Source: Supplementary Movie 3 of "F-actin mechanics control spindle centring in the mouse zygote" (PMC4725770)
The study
The authors fertilise mouse eggs in vitro and film the living one-cell embryo up to its first division. They ask how the two pronuclei (the separate nuclei holding the maternal and paternal DNA), and later the chromosomes, come to be positioned in the cell, and test the roles of the cytoskeleton and of cell mechanics.

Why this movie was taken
It is the control recording of the cytoplasm during the period of pronuclei migration, for comparison with embryos in which a motor protein is disturbed. It shows one control embryo in a single panel, in greyscale transmitted light, with no fluorescent marker shown. One focal plane is shown every 300 ms; 200 frames make about 1 min. Scale bar 10 µm. The frames carry no clock and no labels on structures. Movies of this kind were analysed by image correlation (STICS) to map any movement in the cytoplasm.

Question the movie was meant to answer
Does the content of the cytoplasm move at this stage and, if so, how fast and with what pattern?

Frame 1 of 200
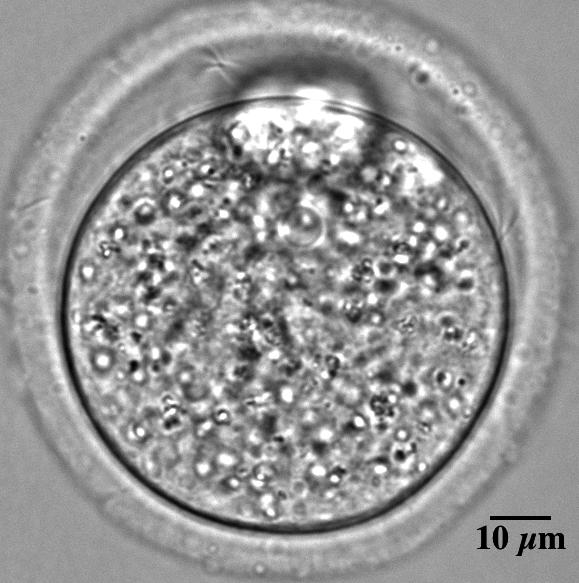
This is a fertilised mouse egg, a cell about 73 µm across inside its zona pellucida, with a narrow perivitelline space between them. The out-of-focus body at one pole, which disturbs the image of the cytoplasm beneath it, is probably the second polar body, though a fertilisation cone could look similar. Near that pole lies a smooth, round body about 7 µm wide containing a small refractile spot. It is probably a young pronucleus with a nucleolus precursor, and its position suggests the maternal one. I cannot identify the second pronucleus in this plane.

The rest of the cell is packed with granules, probably lipid droplets, vesicles and clustered mitochondria, which give contrast by refracting light. In mouse eggs, a cytoplasmic actin mesh and motor-carried vesicles keep such contents agitated. Microtubules, organised without centrioles, and dynein can also transport cargo. These systems could help bring the pronuclei inward, by directed pulling, by bulk flow or by random active agitation.

Here the granules serve as natural tracers of that activity. The cell is in interphase, with a smooth, round outline and no furrow. Granules fill the interior without an obvious streaming lane, but one frame cannot show whether they move; that requires following them over the coming minute.

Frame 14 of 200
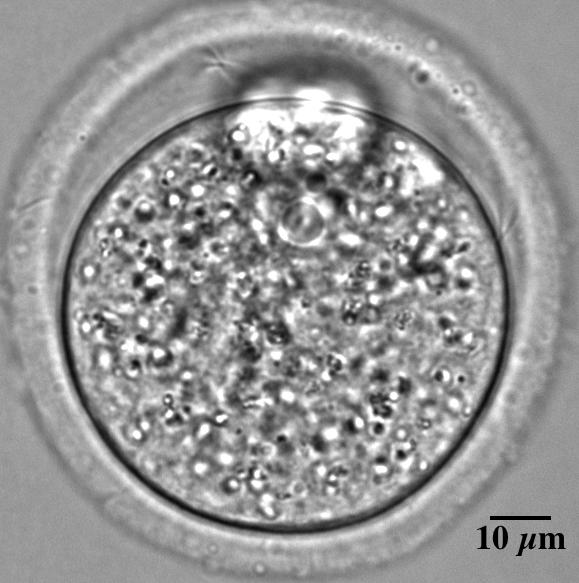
The cytoplasm is agitated locally: over about 4 s, granules shift by a few tenths of a micrometre, up to about 1 µm, and neighbours do not share one clear direction. Several granules brighten, darken or blur as they move in depth, while many clusters keep their identity and rough place. The cortex and zona stay fixed, so this movement is inside the cell, not stage drift.

The presumed pronucleus also moves: its rim sharpens, its inner spot loses brightness, and its round outline shifts about 0.7 µm toward the nearby pole and 0.3 µm sideways. This fits a small move or rotation through the focal plane, and is too brief to count as migration.

Myosin-driven stirring of the actin mesh probably contributes, as in mouse oocytes, along with thermal motion and some microtubule transport. These few seconds cannot separate them. I see no streaming lane, but slow coherent drift could still be hidden beneath the jitter.

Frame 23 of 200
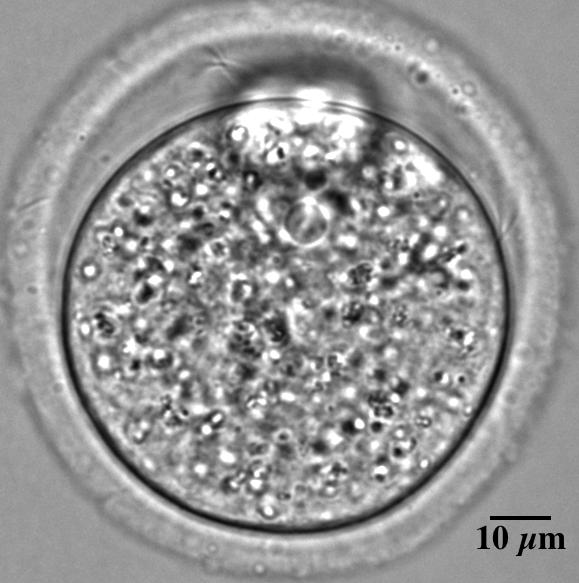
The cytoplasm keeps stirring locally, and now much of the change comes from organelles moving in depth. Over 2.7 s, a cluster and a ring-shaped vesicle near the cell centre come into focus while another cluster nearby blurs. Opposite changes in neighbours, under an unchanged cortex, argue against a focus drift. Most in-plane shifts remain well below 1 µm, and clusters largely travel as units, which suggests linked organelles or a shared mesh around them.

The presumed pronucleus nearly holds its place: its rim, now a closed circle about 7-8 µm across, moves less than 0.2 µm. Its earlier step toward the pole therefore pauses here and looks more like buffeting than a path. In other work pronuclei migrate over hours, at 0.4 µm/min or less (PMC7864974), so migration would need only a small bias in movements this fast, or a slower steady pull that these seconds cannot reveal. I see no common flow direction yet.

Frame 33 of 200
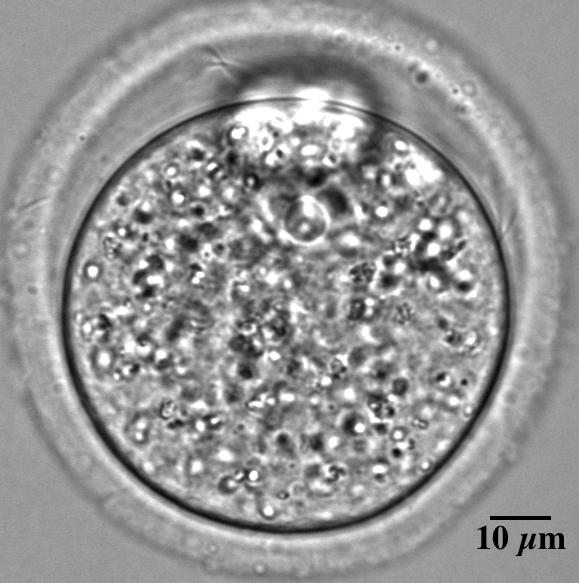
The stirring looks reversible. Over 3 s, the ring-shaped vesicle and dark cluster near the cell centre, in focus a moment ago, lose definition, while granules beside the right-hand cortex sharpen. The cell is therefore probably moving organelles back and forth in depth rather than carrying them steadily past the focal plane.

The presumed pronucleus behaves similarly. Its inner spot returns about 1.5 s into the interval and then persists, while the rim stays sharp and closed and holds within about 0.1 µm. The spot probably moved inside the body, or the body rotated slightly; whole-body defocus fits less well. A vacuole holding a granule remains possible.

Two neighbouring clusters below it shift up to roughly 0.7 µm the same way, but one a few micrometres deeper moves off at an angle and granules near the far cortex move oppositely. Coupling over a few micrometres, as through an actin mesh, would fit this; a cell-wide stream is not apparent.

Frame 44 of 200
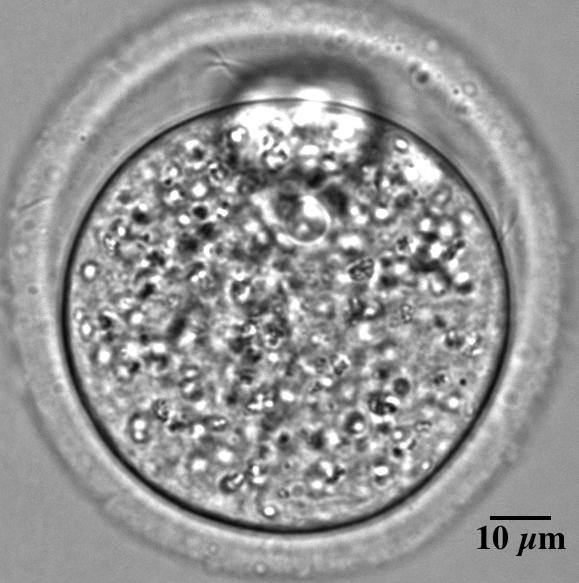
The presumed pronucleus keeps its round outline while other parts come into view around it. Over about 2 s, the rim on its polar-body side weakens where a dark body begins to show, and a bright wedge grows inside its poleward half; the opposite rim and the inner spot stay put, and the outline moves less than 0.1 µm. A bright strip beside the dark body makes the group look like a drop, but the 7-8 µm circle can still be traced for most of its length. A small move or tilt through the focal plane would explain this in seconds better than growth or true migration. The dark body may be a nucleolus precursor or a vesicle pressed against it.

Around it, stirring continues without a shared direction. One cluster in the lower left moves about 0.9 µm toward the cortex (roughly 0.3 µm/s) while a granule pair nearby shifts less, and a cluster right of centre moves the other way. A ring-shaped vesicle near the centre sharpens again, consistent with reversible movement in depth. This still fits local active agitation, probably by actin and myosin, though the frames cannot identify the motor.

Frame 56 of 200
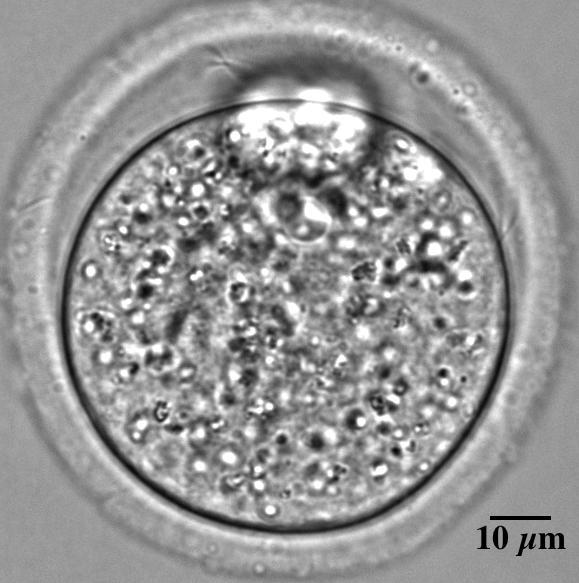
The cytoplasm keeps stirring without carrying its contents far. Over 3.6 s the typical granule shifts only about 0.3 µm, and only a few approach 1 µm, not in a common direction: the ring-shaped vesicle left of centre moves about 0.25 µm away from the polar body, while a cluster on the other side moves about 0.6 µm toward it. Exchange in depth also continues. A granule cluster sharpens beside the left cortex as another fades near the right cortex, which suits local agitation of a linked mesh better than a stream.

Near the polar body, the presumed pronucleus stays within about 0.3 µm of its place, with a slight shift toward the pole. A dark, round body about 4 µm wide is now clearer beside its bright wedge, and the lower rim and inner spot remain. The dark body may be a nucleolus precursor inside a larger pronucleus, or a vesicle pressed against it. Any steady migration remains too slow to separate from this jostling.

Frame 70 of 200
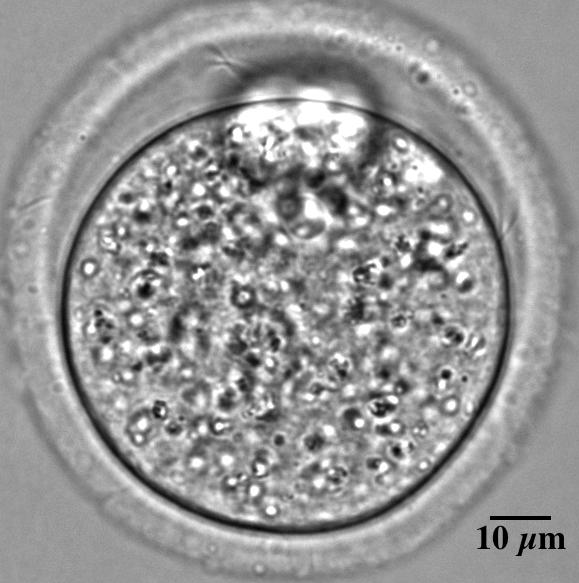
The cytoplasm keeps reshuffling over small distances, and the ring-shaped vesicle left of centre shows this in three dimensions. Over 4.2 s it moves only about 0.4-0.6 µm away from the polar body, but within about 2 s it changes from a bright-edged ring to a dark ring with a bright centre, as expected if it crossed the focal plane. A cluster toward the left cortex moves about 0.4 µm inward and toward the polar-body side. Such opposed motion favours local agitation, although a weak circulation would need averaging over many granules to exclude.

In the presumed pronucleus, the round outline now slides about 0.4 µm poleward as its lower rim blurs, adding to the slight shift before. The dark round body beside it moves no more than that. The step is outward, so it gives no evidence of inward migration; a small displacement or tilt of the body, pushed by the cytoplasm around it, would fit.

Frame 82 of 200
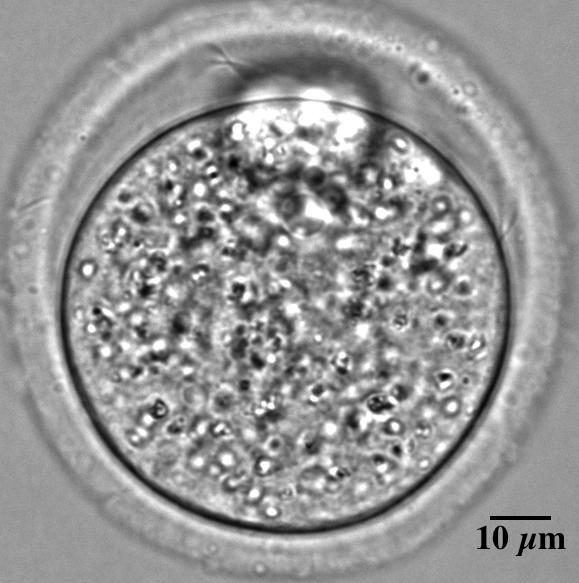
The presumed pronucleus continues to slide toward the polar body rather than inward. Its thin, round outline moves a further 0.4-0.5 µm poleward over 3.6 s, in the same direction as in the previous few seconds, so this now looks like a short drift rather than pure jostling. Two dark round bodies flank its bright wedge and a third, on the polar-body side, fades. They could be several nucleolus precursors within one larger pronucleus, as is common in young mouse pronuclei (PMC6101414), but no outline encloses all of them, so vesicles remain possible.

Elsewhere the cytoplasm stirs in short, uneven steps. The ring-shaped vesicle left of centre holds its place, yet in the last second or so its far side fades and its poleward side darkens, leaving a clump with bright patches; it is probably a small cluster turning through focus. A dark granule well below it slips about 0.5 µm sideways. Such uncoordinated changes suit local pushes on a mesh, probably by actin and myosin, although brief microtubule transport could look similar.

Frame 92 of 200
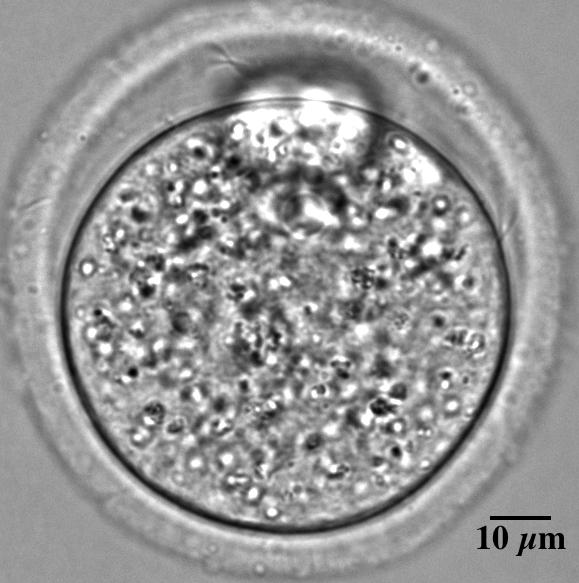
The cytoplasm keeps agitating in place. Over 3 s, the vesicle cluster left of centre, which has just turned from a ring into a clump, stays within about 0.1 µm, so its change of form needs no travel in the plane. A large dark cluster in the lower right instead holds for about 1.5 s, then shifts roughly 0.5 µm outward and away from the polar body, while a dark granule near the left cortex moves nearly 1 µm outward on the other side. Intermittent forces on a local mesh fit this better than a shared current.

Exchange in depth continues: right of centre, one granule cluster sharpens as another a few micrometres away fades.

The presumed pronucleus pauses in its slide toward the pole: its outline shifts only about 0.1 µm, with its bright wedge nearly fixed. Its dark bodies lose some definition, and a brighter edge appears beside the left one. This edge could be part of a wider envelope, but it does not close, so it remains uncertain how the dark bodies relate to the round outline.

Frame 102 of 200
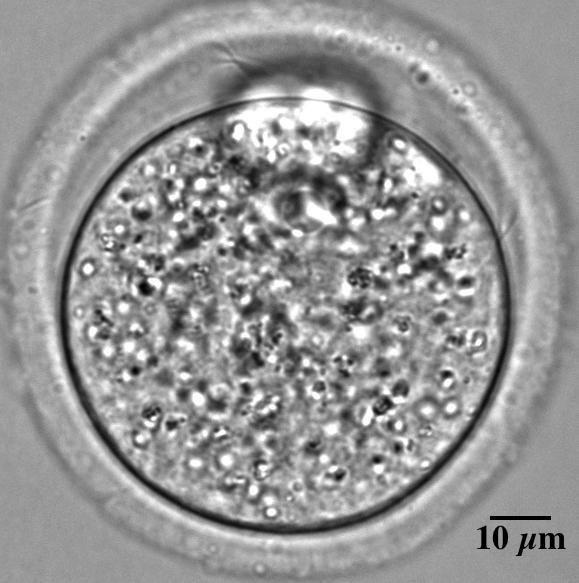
The presumed pronucleus takes its largest step since the opening seconds, and it is again outward. Over 3 s its round outline slides about 0.6 µm toward the polar body, while the bright wedge inside it stays put, so the rim moves past its neighbours. The left dark body regains a clear outline and a darker centre. At about 0.2 µm/s this is far faster than pronuclear migration in other work (0.4 µm/min or less, PMC7864974) and in the opposite direction, so a push from the stirred cytoplasm or a tilt in depth is likelier.

The rest of the cytoplasm still exchanges organelles in depth. The granule cluster right of centre tightens into a compact, well-focused clump, mostly in the first 1.5 s, yet shifts only about 0.2 µm. Meanwhile the vesicle cluster left of centre loses definition. A small cluster in the lower left slips about 1 µm away from the polar body while its neighbours move less than half that, so the forces remain local, consistent with pushing on an actin mesh.

Between the pronucleus and the cell centre, a granule-poor patch now shows faint concentric rings. It might overlie an out-of-focus pronucleus or vesicle, but no envelope is visible.

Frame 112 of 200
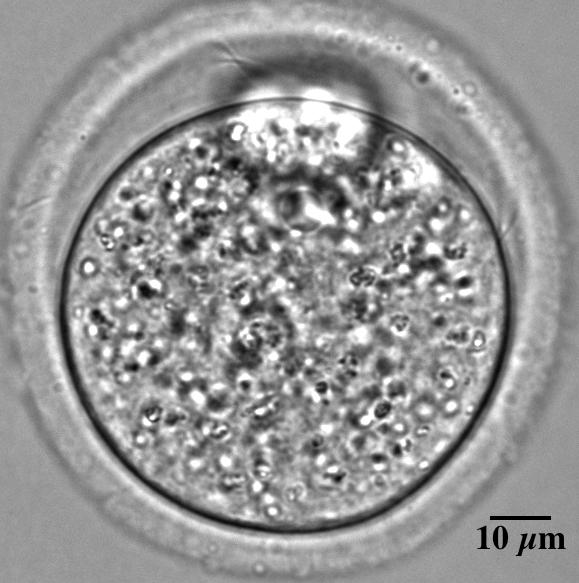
The organelles near the cell centre rearrange without the region as a whole moving. Over 3 s, a loose patch of dark granules becomes a rounder cluster about 6-7 µm across with bright grains, while its middle stays within about 0.5 µm. Rotation or a small move in depth would explain this better than new assembly in so short a time.

Two clusters on its right both shift outward, but at different times: the one farther from the polar body slips about 1.2 µm, mostly in the first 2 s, then nearly holds; the clump nearer the pole waits and moves about 0.7 µm near the end. A steady stream should carry both together, so separate, intermittent local forces, probably from actin and myosin, fit better. A cluster beside the left cortex sharpens but barely travels.

The presumed pronucleus stays within about 0.3 µm. The faint concentric rings below it fade, weakening my suggestion of a hidden pronucleus there; diffraction from a moving granule is likelier.

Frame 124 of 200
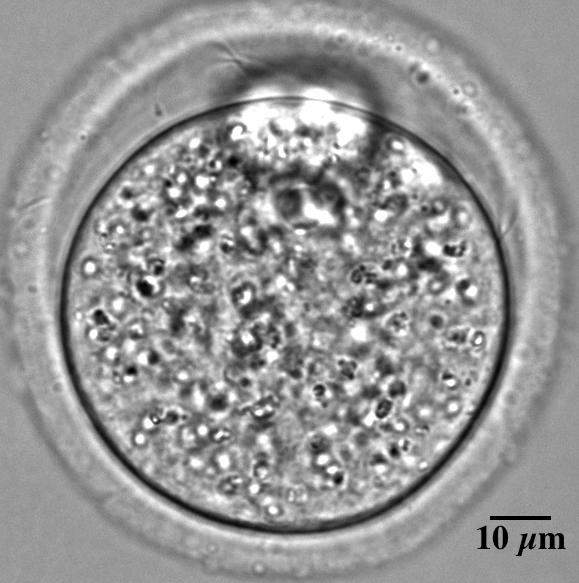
The cytoplasm keeps turning its contents over in place, and the rounded cluster near the cell centre now shows that its compact form was temporary. Over 3.6 s its bright grains lose definition, mostly in the first 2 s, leaving a dark patch with one bright spot, while the vesicle cluster just poleward regains a ring-like edge. These opposite changes support rotation or movement in depth rather than organelles assembling and dispersing.

The two clusters to the right that had shifted outward do not continue, and stay within about half a micrometre. A clump deeper in the cell moves only about 0.3 µm away from the polar body, mainly early on. Such short, unsustained steps again suit local forces, probably on an actin mesh, better than a persistent current.

The presumed pronucleus creeps another 0.3 µm toward the pole, which leaves its outline more than 2 µm poleward of where the minute began. The two dark bodies flanking the wedge become clearer as the lower rim fades. They could be nucleolus precursors coming into focus, but no envelope surrounds the whole group, and it makes no inward step.

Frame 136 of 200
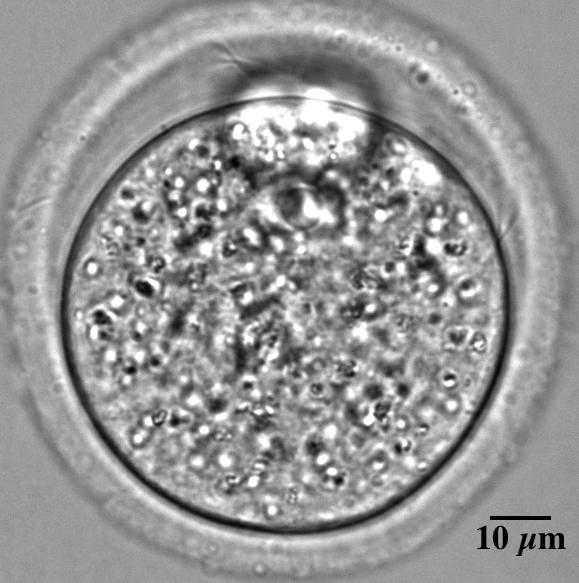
The organelles near the cell centre keep turning over in depth. Over 3.6 s the rounded cluster steadily changes from a ring of dark lobes to a longer, granular patch, the ring-like vesicle cluster just poleward flattens and blurs, and the dark band between them becomes clearer. Their middles shift less than about 0.5 µm, so these neighbours probably tilt or shear within a shared mesh rather than travel.

On the right, a granule cluster stays sharp for about 2 s and then blurs. Of the two clusters that had paused, the one nearer the pole creeps about 0.8 µm away from the polar body, but its neighbour moves only about 0.3 µm. The forces still look local, with no shared current.

The presumed pronucleus stops sliding toward the pole: its outline holds within about 0.1 µm. The left dark body stays put with the rim's curved poleward edge above it, while its partner loses definition. They need not belong to one rigid body, and there is no inward migration.

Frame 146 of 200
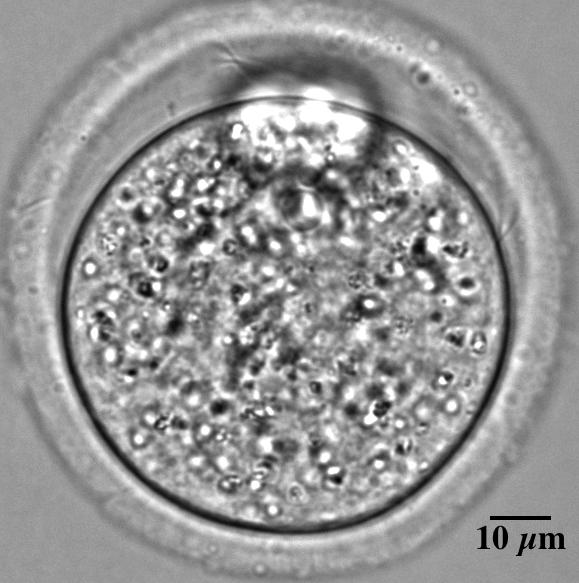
The central organelle patch continues to come apart within its own space, so its elongated form was temporary too. Over 3 s its bright grains dim and thin out, while a dark clump on its right becomes distinct during the first half. The dark band just poleward keeps its contrast at first and fades mainly in the last second. Such unequal timing suggests neighbouring organelles are turning or shifting in depth separately, not being carried together.

To the right, a small ring-shaped cluster slips up to about 1 µm inward, mostly in the second half, yet the cluster just below it gains a bright centre and moves about 0.7 µm poleward. This steep difference over 4-5 µm again favours local forcing, probably by actin and myosin, over a current.

In the presumed pronucleus, the left dark body and bright wedge stay in place while the right-hand body and its edge blur. The thin outline around the wedge, about 8 µm wide, therefore stands out better; it is the same round rim seen from the start, now traceable around about three quarters of the circle. It shifts about 0.2 µm back from the pole, too little to call inward migration.

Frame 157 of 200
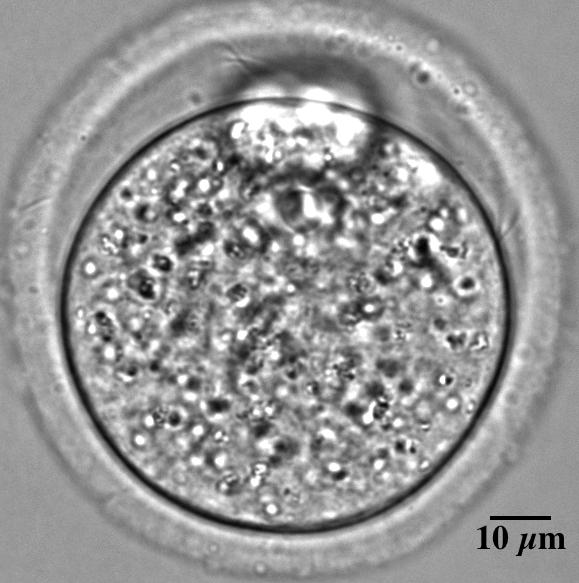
The cytoplasm keeps turning organelles through depth, with small sideways steps. Over 3.3 s a granule cluster right of and below the cell centre resolves into bright, fine grains yet stays within about 0.5 µm of its place, while a dark patch left of centre loses contrast, mostly in the first second. The vesicle cluster between them becomes a rounded, grainy clump again, another reversal that suits rotation or bobbing in a shared mesh better than assembly.

One small ring-shaped cluster, between the vesicle cluster and the presumed pronucleus, creeps about 1 µm toward the cell midline, mainly after the first second, and becomes larger and grainier. The paired clusters nearer the left cortex barely travel, so its drive is local: actin-myosin agitation remains likely, but a short microtubule run is possible.

In the presumed pronucleus, the right-hand dark body regains its outline as the lower rim weakens. Its earlier blurring was therefore reversible, probably a change in depth, and the group still makes no clear inward step.

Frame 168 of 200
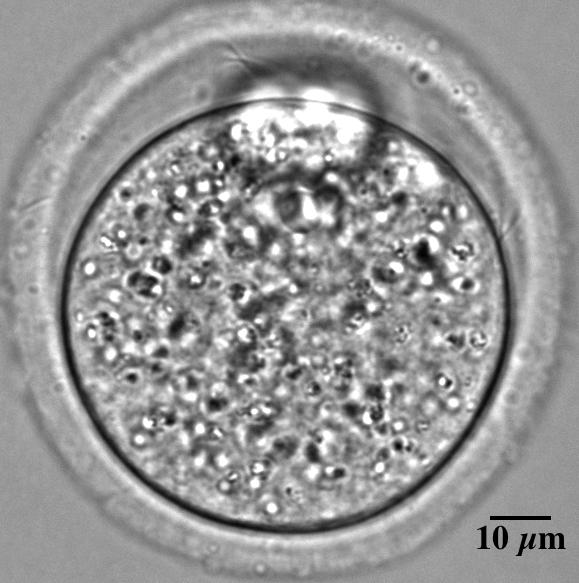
The cytoplasm keeps passing organelles through depth, and one small cluster below and right of the cell centre makes a complete pass within 3.3 s. It grows into a sharp, dark-edged ring by about 2 s, then fades, with its middle moving less than about 0.5 µm. Its close neighbour, the fine-grained cluster that resolved earlier, stays visible in place, so forces still differ over a few micrometres. Actin-myosin agitation could produce this, but bobbing in depth does not identify the motor.

Poleward of it, a cluster loses its bright spot mainly in the last second, while the band beside the vesicle cluster darkens and elongates, mostly in the first half. The dark patch left of centre regains contrast, another reversal rather than steady transport.

In the presumed pronucleus, the right-hand dark body becomes still clearer, while the left body and wedge hold their places. Separate changes in depth remain likely; no closed envelope or inward step appears.

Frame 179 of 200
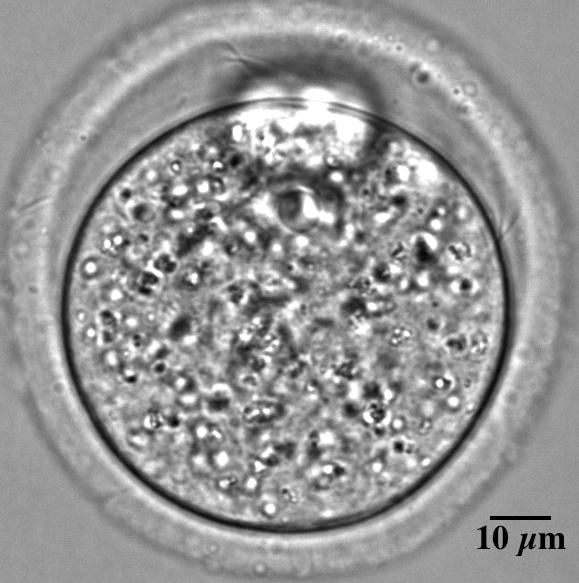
The cytoplasm keeps remaking its organelle clusters in place. Over 3.3 s the central patch, which had lost its bright grains, regains a field of fine ones, mostly in the second half, while the dark band just poleward thins and fades. A cluster toward the lower left changes from a few bright spots to a rimmed oval about 6 µm long, also mainly late. Their middles move less than about 0.5 µm, so these organelles probably tilt or move in depth within a shared mesh. The central patch's return shows that its earlier break-up was reversible, as local agitation would allow. Granules on the right mostly hold their places, so no shared current appears; the frames still cannot identify the motor.

In the presumed pronucleus, the right-hand dark body blurs again as the lower rim returns, repeating their earlier opposite changes. Small tilts of a structure containing both could cause this, though separate bodies remain possible. The left body shifts only about 0.5 µm sideways, with no inward step.

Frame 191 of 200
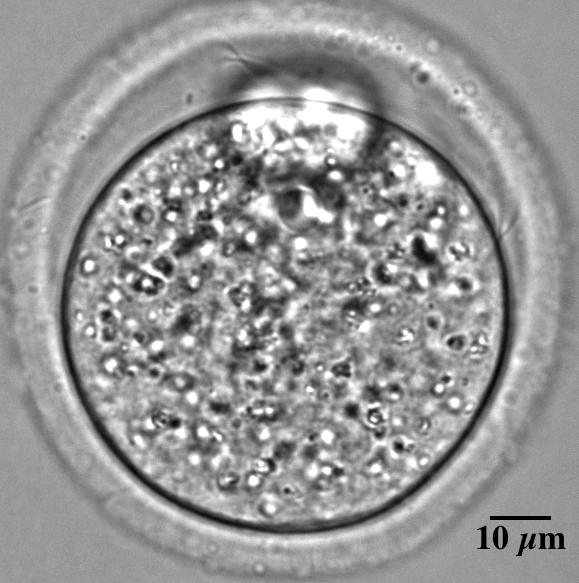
The cytoplasm is still stirring in short local steps, and two more clusters reverse. Over 3.6 s the central patch loses its bright fine grains again, and the rimmed oval in the lower left shrinks back to a few bright spots, while the vesicle cluster just poleward becomes a clearer rounded clump. The middles of these clusters barely travel, so rotation or movement in depth remains likelier than assembly and dispersal.

Sideways, the dark patch left of centre holds for about 2 s, then slips roughly 1 µm inward and poleward as it blurs. A granular cluster in the lower left also moves nearly 1 µm inward, yet the dark granule beside it stays put. Actin-myosin forcing of a local mesh would fit, although a short microtubule run could look similar.

In the presumed pronucleus, the right-hand body darkens as the lower rim weakens. This repeated opposition modestly strengthens the idea of one tilting structure. Its left body keeps its place, so I still see no inward migration.

